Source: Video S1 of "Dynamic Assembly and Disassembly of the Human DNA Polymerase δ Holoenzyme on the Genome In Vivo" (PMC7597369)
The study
The authors follow single molecules of Pol δ (SNAP tag on its catalytic subunit p125) and PCNA (Halo tag) in living human LOX melanoma cells, to study how they interact with the genome and with each other.

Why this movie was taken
The text cites it with Video S2 for two-colour tracking in cells making wild-type SNAP-Pol δ and Halo-PCNA, probably clone C11. Only one greyscale channel is visible and it is not named, so it may be Pol δ (SNAP-Cell 647-SiR dye) or PCNA (JF549 dye). Only a sparse subset of molecules is labelled. By the method, chromatin-bound molecules appear as sharp spots and fast-diffusing ones as blur. Cells were chosen as S phase by their punctate PCNA. HILO illumination, 500 ms exposures, channels alternating, about 1.34 s between images of one channel in the original recording. The printed clock runs from 0 to 160 sec; there is no scale bar.

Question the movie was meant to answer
Where in the nucleus do single labelled molecules appear as sharp spots, and for how long does each stay?

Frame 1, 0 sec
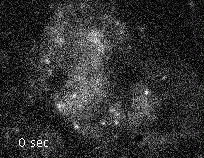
A human melanoma nucleus, chosen in S phase, is copying its DNA. PCNA, a ring-shaped trimer loaded around DNA by RFC, tethers Pol δ, which is known from other work to extend Okazaki fragments on the lagging strand and to fill repair gaps. Each molecule alternates between searching the nucleoplasm and being held on chromatin. Because only a few molecules carry dye, the movie can show where single ones are held and for how long; whether they are Pol δ or PCNA is not stated.

At the start, both states seem to be present. Much of the labelled protein forms a patchy haze, as expected if molecules travel far during a 500 ms exposure, although out-of-focus molecules would add to it. About half a dozen compact spots stand out, mostly near the margin of the main haze, with another bright one in a separate hazy patch beside it, either a nuclear lobe or a neighbouring cell. These molecules barely moved during the exposure, so they are probably chromatin-bound, perhaps at replication sites. Dimmer areas within the haze may be nucleoli, or parts of the nucleus outside the illuminated layer. One frame cannot give a residence time; that depends on which spots persist.

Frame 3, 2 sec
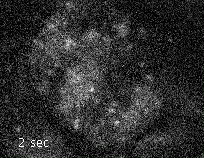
Labelled molecules are already sorting into brief and longer stays on chromatin. Along the lower nuclear margin, two spots remain at nearly the same sites from 0 to 2 sec, as expected for molecules held on chromatin, perhaps by a PCNA ring around DNA. A third between them, and one at the opposite side margin, are still there at 1 sec but gone by 2 sec. Each may have let go, bleached or left the illuminated layer; one loss cannot tell these apart. Their stays are also minimum values, since they were present at the start. A new compact spot within the central haze at 2 sec could be a fresh binding event, but it needs to persist.

The haze rearranges each second, consistent with a mobile pool being resampled, while the large dim area beside it stays dim. Haze now bridges the lower margin to the separate patch, so that patch is more likely a lobe of this nucleus than a neighbouring cell.

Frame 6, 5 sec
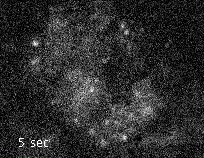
Labelled molecules keep exchanging between the mobile pool and chromatin, and the central molecule first seen at 2 sec now looks like a real binding event. It returns at nearly the same site through 5 sec, weaker at 3 sec, so it has been held for at least about three seconds. At the left-hand lower margin, the spot present from 0 sec fades out after 3 sec, while a neighbour less than two spot-widths away, visible since 1 sec, persists, so one molecule was probably lost beside another that stayed. The right-hand site is clear through 4 sec and weak at 5 sec.

Other stays are shorter: a few spots within the haze sharpen for only one image. At 5 sec, compact spots appear along the lower and left margins, and a previously diffuse patch at the upper margin resolves into two. These may be new captures, perhaps by PCNA rings or primer ends, or molecules entering focus.

A sharp spot also appears well outside the main haze at 4 sec and is gone by 5 sec, so compactness alone does not prove chromatin binding.

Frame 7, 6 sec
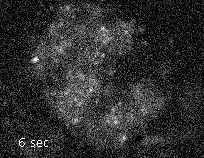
Labelled molecules are turning over within about a second at some chromatin sites while others hold on. On the left margin, the bright molecule seen at 5 sec is gone, and a compact spot now shines further down, where there was only a weaker, more diffuse patch. Because that second site already had signal, the likelier reading is one molecule lost and another settling or coming into focus. A single molecule that let go and rebound nearby cannot be excluded, since a freely diffusing protein could cover that distance between images.

The central molecule persists, though fainter, so its stay is now at least about four seconds. The rightmost lower-margin spot and a weaker one at the left end of that margin also remain, while two between them fade. The pair at the upper margin has dissolved into haze, so those were probably brief captures, or molecules that bleached or left focus. New spots in the upper haze are still single-image sightings.

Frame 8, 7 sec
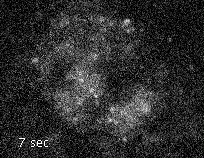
Labelled molecules at two nuclear-margin sites are still held on chromatin while others come and go around them. The left-margin spot stays at nearly the same place, dimmer, so the capture seen at 6 sec has lasted into a second image, at least about a second. A single dye bleaches all at once, so the dimming fits a molecule that shifted in depth, or let go or bleached partway through the exposure. The rightmost lower-margin spot also persists, weaker.

The bright patches in the upper haze at 6 sec have dispersed, so they were brief captures or chance clusters of mobile molecules. A compact spot and a weaker companion now stand out at the upper right margin, and another in the central haze, all candidates for new binding. The central molecule captured at 2 sec is still at its site despite the brighter haze around it, so it has probably been held for about five seconds.

The mobile pool is brighter in the centre and the lower right lobe, which still looks continuous with this nucleus.

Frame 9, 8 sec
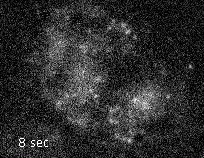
Labelled molecules keep being released and recaptured, and few sites stay occupied through both images. The left-margin molecule is gone, leaving only haze, so its clear stay covered just the 6 and 7 sec images before it let go, bleached or left focus. The other compact spot in the central haze is also lost, but the molecule captured there at 2 sec is still in place, now weaker, about six seconds on. A spot at the lower edge of that haze stays put for at least about a second, so it too is probably held on chromatin.

At the upper right margin, the bright spot gives way to a short row of weaker ones, while its companion's site stays occupied and sharpens. Several molecules may be binding close together, perhaps at a replication focus, but mobile molecules could also make such a cluster. The rightmost lower-margin site is now faint, and a brighter spot has appeared about two spot-widths beyond it, so a second molecule has probably bound close by.

Far outside the haze, a faint spot sharpens in place, so even persistence does not prove chromatin binding; it could be cytoplasmic protein or stuck dye.

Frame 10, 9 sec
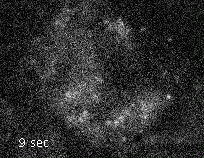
Most labelled molecules are still being resampled from the mobile pool, but one at the outer edge of the lower right lobe now looks held. It was faint at 8 sec and is sharper and brighter at the same place, so it has stayed at least about a second. Probably it is chromatin-bound at the nuclear rim, though the sparse haze there leaves a position outside the nucleus possible.

The molecule captured in the central haze at 2 sec is gone, ending about six seconds of occupancy. The one at the lower edge of that haze has weakened to a soft patch at its site, so its stay may extend to about two seconds or may be ending. The upper right row has merged into a broader patch, which weakens the case for several molecules each held in place. At the rightmost lower margin, the bright neighbour seen at 8 sec is gone while the original site is occupied again, so that place has carried signal for about four seconds.

An elongated cluster brightens between the lower margin and the lobe. Most of it is still a single-image sighting, but one of its spots sits where the right-hand lower-margin molecule has been since the start. The far-outside spot is gone, so it need not have been permanently stuck dye.

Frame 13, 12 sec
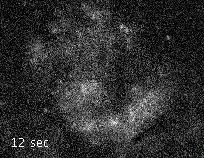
Labelled molecules give up some sites within a second or two while others keep being occupied. The molecule at the outer edge of the lobe, sharp at 9 sec, is gone by 10 sec and does not return, so its clear stay was only about a second before it let go, bleached or left focus.

Part of the elongated cluster at the lower margin is more than a single-image sighting. One of its sites carries signal from 9 to 12 sec, weaker in the middle, and it is the same place as the right-hand lower-margin spot of 0 sec, which has shown at least weak signal in every image since. One molecule held for about twelve seconds would fit, but so would successive captures at a replication focus. A neighbouring site in the lobe is sharp at 10 and 11 sec, then dissolves into haze.

The upper right patch disperses at 10 sec, then compact signal returns, probably by new binding.

Beyond that margin, an isolated spot lasts from 9 to 12 sec, faint at 10 and drifting slightly. Its surroundings are as dark as the background, so it probably lies outside the nucleus.

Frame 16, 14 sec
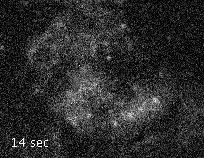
Labelled molecules at the upper right margin now give a better case for chromatin binding than the merged patch at 9 sec did. Two neighbouring spots are sharp at 12 and 13 sec, and one stays at its site at 14 sec while its partner is lost. The survivor has probably been held for about two seconds or more, and the separate loss suggests two molecules rather than one complex.

At the lower margin, the site occupied from 9 to 12 sec is empty at 13 sec, but a spot returns very near it at 14 sec. This favours successive captures, perhaps at a replication focus, though dye blinking or a shift in depth could also interrupt a single stay. A neighbouring site in the lobe sharpens at 13 sec, then broadens.

The isolated molecule outside the upper right margin lasts to 13 sec, about four seconds in all, then nearly vanishes. Another bright spot outside the nucleus appears only at 13 sec, an image shown twice and so counted once. New spots in the dim central area and outer lobe await confirmation.

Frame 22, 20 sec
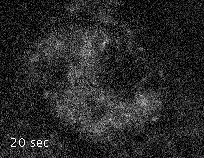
Labelled molecules bind at a few sites for seconds, and one stay can now be followed from start to end. Between the central haze and the lower right lobe, a spot is absent at 16 sec, equally sharp at 17, 18 and 19 sec and gone by 20 sec. It was therefore probably held on chromatin for about two to four seconds before letting go, bleaching or leaving focus; its sudden loss at steady brightness fits a single molecule.

A neighbour nearer the central haze is clear at 16 and 17 sec, weak at 18 sec, clear again at 19 sec and soft at 20 sec. The lower-margin site stays occupied from 14 to 16 sec, fades, returns brightly at 19 sec and is empty at 20 sec. Its repeated use since 0 sec strengthens the case for successive captures, probably at a replication focus, though blinking remains possible.

A molecule at the lobe's outer edge persists from 18 to 20 sec. The central spot seen at 14 sec was not confirmed. By 20 sec most sharp spots are gone and haze dominates; one image cannot separate bleaching from chance unbinding.

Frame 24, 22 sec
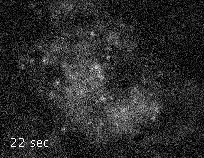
Labelled molecules are being caught on chromatin again, so the scarcity of sharp spots at 20 sec was not simply irreversible bleaching. By 22 sec, new spots stand out along the left side, in the upper haze and as a cluster in the central haze. Most were absent at 21 sec, so they are single-image sightings. Having so many appear together fits chance binding from the mobile pool, but a small focus shift could also bring already bound molecules into view.

Two longer stays are better supported. At the lobe's outer edge, the molecule followed since 18 sec weakens at 21 sec but is visible at 22 sec, extending occupancy to about four seconds if it is the same one. Between the central haze and the lobe, the neighbour first clear at 16 sec still holds its place: it dims to a soft patch at 20 sec and sharpens again at 21 and 22 sec, about six seconds of occupancy. One bound molecule changing in depth would fit, as would quick recapture. The reused lower-margin site is sharp again at 21 sec and barely detectable a second later.

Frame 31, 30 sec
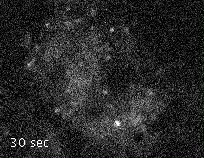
Labelled molecules are repeatedly or continuously held at one site between the lower nuclear margin and the lobe, the same place that has been occupied on and off since 0 sec. It is sharp at 23 sec, weaker at 24, barely above the haze at 25 sec, and occupied again from 26 to 30 sec, when it is brightest. One molecule held for about seven seconds, dimming through blinking or a depth shift, would fit this stretch; over the whole half minute, successive captures are likelier, perhaps at a replication focus. A second molecule or sharper focus could explain the late brightening.

At the upper right margin, one molecule stays put from 28 to 30 sec, while its weaker neighbour blurs by 30 sec, so they probably behave independently. A spot at the lobe's outer edge lasts until 23 sec but is gone at 24 sec, ending about five seconds of occupancy if it is the molecule followed since 18 sec. The central cluster shifts between images and disperses by 25 sec, favouring mobile molecules over stable binding.

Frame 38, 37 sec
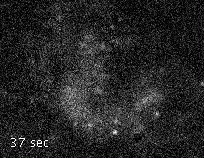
Two labelled molecules now seem to account for the bright lower-margin signal at 30 sec, as it resolves into two spots by 31 sec. The inner one, at the site reused since 0 sec, is occupied at 31 and from 34 to 37 sec at nearly the same place, but is unclear at 32 sec, so one long stay with blinking or successive captures both fit. The outer spot is present in every image and shifts unevenly outward. If it is one molecule, it has been held for about six seconds, probably on chromatin that is itself moving; exchange between neighbouring sites would also fit. Simple drift of the nucleus is unlikely, because its inner neighbour stays put.

At the upper right margin, the 30 sec site is empty at 31 and at most faint at 32 sec while a spot sits nearby, then occupied in place from 33 to 36 sec and weak at 37 sec, favouring rebinding. The left-margin site is occupied through 32 sec but gone by 34 sec. A lobe-edge spot at 37 sec is still a single sighting.

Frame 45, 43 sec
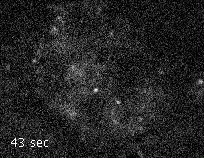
Labelled molecules let go of some nuclear-margin sites while others bind deeper inside. The outer lower-margin spot jumps about two spot-widths farther out between 37 and 38 sec, holds that place through 40 sec, is faint at 41 sec and gone by 42 sec. The abrupt step, with its inner neighbour unmoved, makes release and capture at a second site, by the same or another molecule, likelier than the moving chromatin I favoured earlier. The inner site carries signal from 37 to 42 sec, weak at 38 and 42 sec, then only a soft patch remains, so occupancy lasts at least about five seconds.

At the far left margin, a spot appears at 38 sec, stays to 40, is missed at 41 and is back at 42 and 43 sec, fitting rebinding or blinking. The lobe-edge molecule reaches only 38 sec.

In the central haze, a molecule captured by 42 sec stays in place and sharpens at 43 sec, probably chromatin-bound. Its neighbour at 43 sec is a single sighting.

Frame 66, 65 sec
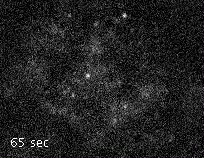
Labelled molecules now give some of the longest stays so far. At the lower left nuclear margin, a molecule is faint at 47 sec, bright at the same place in every image from 48 to 59 sec, and gone at 60 sec. Its sudden arrival and loss at roughly steady brightness fit one molecule held for about eleven seconds. The central molecule from 42 sec is at its site in every image to 50 sec, then lost by 51 sec, about eight seconds in all. In other work, human HeLa forks average about 1.65 kb per minute (PMC4829660) and Okazaki fragments are 150 to 250 nucleotides (PMC4725372), so a fork passes one fragment's length in about five to nine seconds; synthesis itself is not visible here.

Near the upper limit of the field, a molecule stays from 58 to 64 sec where the nuclear haze is thin, so it is probably bound near the nuclear margin. In the lobe, a bright spot lasts from 53 to 57 sec and is lost by 58 sec; a weaker one is back at that place at 65 sec, perhaps by rebinding. Other 65 sec spots, including a new bright central one, are single sightings, but show that fluorescent molecules remain.

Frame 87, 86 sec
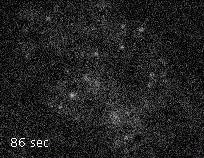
Labelled molecules are still held for many seconds at a few sites. At the lower left of the central haze, a spot appears weakly at 74 and 75 sec, is sharp from 76 sec, brightest at 81 sec and still in place at 86 sec, present in every image, so one molecule has probably been chromatin-bound for at least ten seconds. A single-image spot stood at almost the same place at 65 sec, which could be earlier use of the site or chance.

At the upper right margin, another site is occupied in every image from 73 to 86 sec, about thirteen seconds so far. The bright upper-margin spot is present in every image from 65 to 76 sec, dim at 71 sec, and is gone at 77 sec: most simply one stay of at least eleven seconds, though the dip allows a quick exchange. The longest occupancy, from 67 to 85 sec, lies where the nuclear haze meets the top limit of the field, so it is probably bound in this nucleus, which the field cuts off there.

The bright central molecule at 65 sec is gone by 66 sec, a stay of about a second or less.

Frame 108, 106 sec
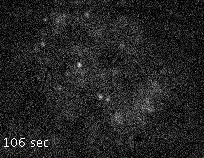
Labelled molecules are still being captured, and one site now has the longest occupancy I can place near the nuclear haze. Beside the large dim area, toward the upper right margin, a spot appears at 86 sec and is present in every image to 106 sec. It is sharp to 100 sec apart from dips such as that at 93 sec, then weak and less than a spot-width away from 101 sec. One molecule held for 20 seconds, or slightly moving with its chromatin, is possible; the late shift also allows a second capture, perhaps at a replication focus.

Between the central haze and the lobe, a molecule is sharp at 99 sec, missing at 100 sec, then at the same place from 101 to 106 sec. It blinked, or another was captured there, as expected at a site that stays available. A brighter neighbour joins it at 106 sec, so far a single sighting. A central spot captured at 103 sec stays nearly in place and is brighter by 106 sec, while a bright one below it is lost.

The molecule at the lower left of the central haze lasts to 89 sec, about fifteen seconds in all, and another at the upper right margin to 94 sec, about 21 seconds. Release, bleaching or loss of focus could end either stay.

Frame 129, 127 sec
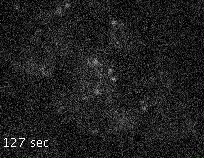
Labelled molecules now give the cleanest long stays so far, with several held while the haze around them keeps changing. The central molecule captured at 103 sec stays sharp in place in every image through 124 sec and is gone at 125 sec. It was probably chromatin-bound for about 21 seconds before letting go, bleaching or leaving focus. The site beside the large dim area, occupied since 86 sec, sharpens again and then empties between 110 and 112 sec, about 24 seconds of occupancy.

Between the central haze and the lobe, the site first used at 99 sec carries signal to about 125 sec, brightest near 113 sec, but is empty at 107 and 116 sec, so blinking or successive captures are likely there. Its neighbour at 106 sec is not held: that site is empty at 107 sec.

A further site, on the central haze's edge, is occupied in every image from 113 to 127 sec, slightly displaced at 124 sec and joined by a close partner by 127 sec. Another within the central haze fills at 122 sec and still carries signal at 127 sec.

These stays exceed the five to nine seconds estimated for one Okazaki fragment. Retained Pol δ or PCNA left on DNA could both fit; duration alone cannot identify the protein.

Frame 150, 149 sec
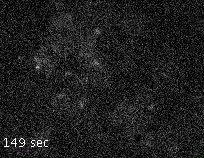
Labelled molecules still bind for seconds, and one site within the central haze now shows the longest run of occupancy. It carries signal from 122 to 149 sec, missing only at 144 sec, broad at times, sharp at 134 to 137 sec and weak after 142 sec. One molecule held on chromatin for more than 20 seconds would fit the first part, but the gap and the changes in sharpness also allow successive captures, perhaps at a replication focus.

Of the close pair at the haze's edge, one site remains clearly occupied to 134 sec while its partner is lost by 129 sec, so they probably behave independently. The survivor was captured at 113 sec and has been there in every image since, about 21 seconds. Two later stays are well defined. One, at the lobe's lower margin, lasts from 132 to 143 sec. The other, between the central haze and the lobe, lasts from 134 to 142 sec, at the same place that was occupied from 99 to about 125 sec, which suggests reuse of a binding site.

Along the left side, bright spots at 142 and 146 sec mostly occupy different places, favouring turnover. Few sharp spots remain at 149 sec, but earlier recoveries warn against blaming bleaching alone.

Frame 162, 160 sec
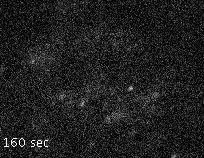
Labelled molecules stay exchangeable to the end of the movie, while a few sites remain occupied for many seconds. At the lower edge of the central haze, one site carries a spot in every image from 149 to 160 sec, varying in brightness. One chromatin-bound molecule held for at least 11 seconds fits, and the recording ends before its release, but recapture between images remains possible. Deeper in the haze, a spot faint at 149 sec is clear from 151 to 156 sec, weak at 158 sec and gone by 160 sec, a probable stay of about seven to nine seconds.

The upper-margin spot holds its place only to 153 sec, and a left-side one lasts from 151 to 154 sec, shifting slightly. A new molecule near the upper edge of the lobe is sharp at 158 and 160 sec, so fresh captures probably continue even as the upper haze thins. Stays here thus range from about a second to tens of seconds, probably mixing brief encounters with retention on DNA; bleaching and focus loss shorten many of them.

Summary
In this S-phase nucleus, labelled Pol δ or PCNA molecules alternate between searching the nucleoplasm and being held, probably on chromatin. From other work, RFC loads PCNA rings around DNA, and PCNA tethers Pol δ during lagging-strand synthesis and repair. Synthesis itself is not visible here.

At 0 sec, a few compact spots stand out from a bright haze of probably mobile molecules. Over the next 20 seconds most stays last one to four seconds, but one lower-margin site is occupied again and again until about 46 sec. Many spots appear together at 22 sec after few at 20 sec, so captures continue, though a focus shift could contribute. Longer stays follow: about eleven seconds at the lower left margin (48 to 59 sec), and about 21 seconds each for a central molecule (103 to 124 sec) and one at the haze's edge (113 to 134 sec). The central haze falls to about half its starting brightness by 65 sec and a quarter by 160 sec, probably mainly through bleaching. A molecule near the lobe's upper edge, sharp from 158 to 160 sec, shows that captures probably continue.

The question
The movie answers this partly. Sharp spots appear at the nuclear margin, within the central haze, in the lower right lobe and between the two, with no single preferred region evident; the large dim area holds few. Many last about one to four seconds (17 to 19 sec), others about eight to fifteen (42 to 50, 48 to 59, 74 to 89 sec), and the best long stays about 21 (103 to 124, 113 to 134 sec). Occupancy from 86 to 110 and from 122 to 149 sec may combine several molecules. Bleaching, focus loss and stays cut off by the recording make many durations minimum values, while exchange between images, about 1.3 seconds apart, could lengthen others. The protein is unidentified.

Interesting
First, some sites seem to be reused. The lower-margin site shows a spot in about 70% of images during the first 46 seconds, against 4% on average, and at most 21%, at other places of similar haze. This could mean successive captures at one replication focus; in other work Pol δ is described as able to leave PCNA on a stalled primer end and rebind it (PMC9508823). Confidence is high that the site is special, but moderate that molecules exchange there, because one blinking molecule looks similar. Dense PCNA labelling to mark foci and fixed cells to measure blinking would test it.

Second, a few stays of roughly 20 seconds exceed the time for one Okazaki fragment, about five to nine seconds from a fork speed of 1.65 kb per minute (PMC4829660) and fragments of 150 to 250 nucleotides (PMC4725372). Pol δ may be retained across fragments, or PCNA may remain on DNA before unloading. Confidence is high that long stays exist, low on their cause. Time-lapse with dark intervals would correct for bleaching; depleting the PCNA unloader ATAD5, which raises chromatin-bound PCNA (PMC6546911), should lengthen PCNA stays.

Third, compact spots appear well outside the main haze, at 8 sec for example, and one nearby lasted about four seconds from 9 sec. The paper's Video S2, apparently the other channel of the same nucleus, shows these places at background too, so they are probably not in this nucleus; they could be cytoplasmic protein or free dye. Confidence in their location is moderate. A DNA or nuclear-envelope marker and dye-only cells without tags would decide.

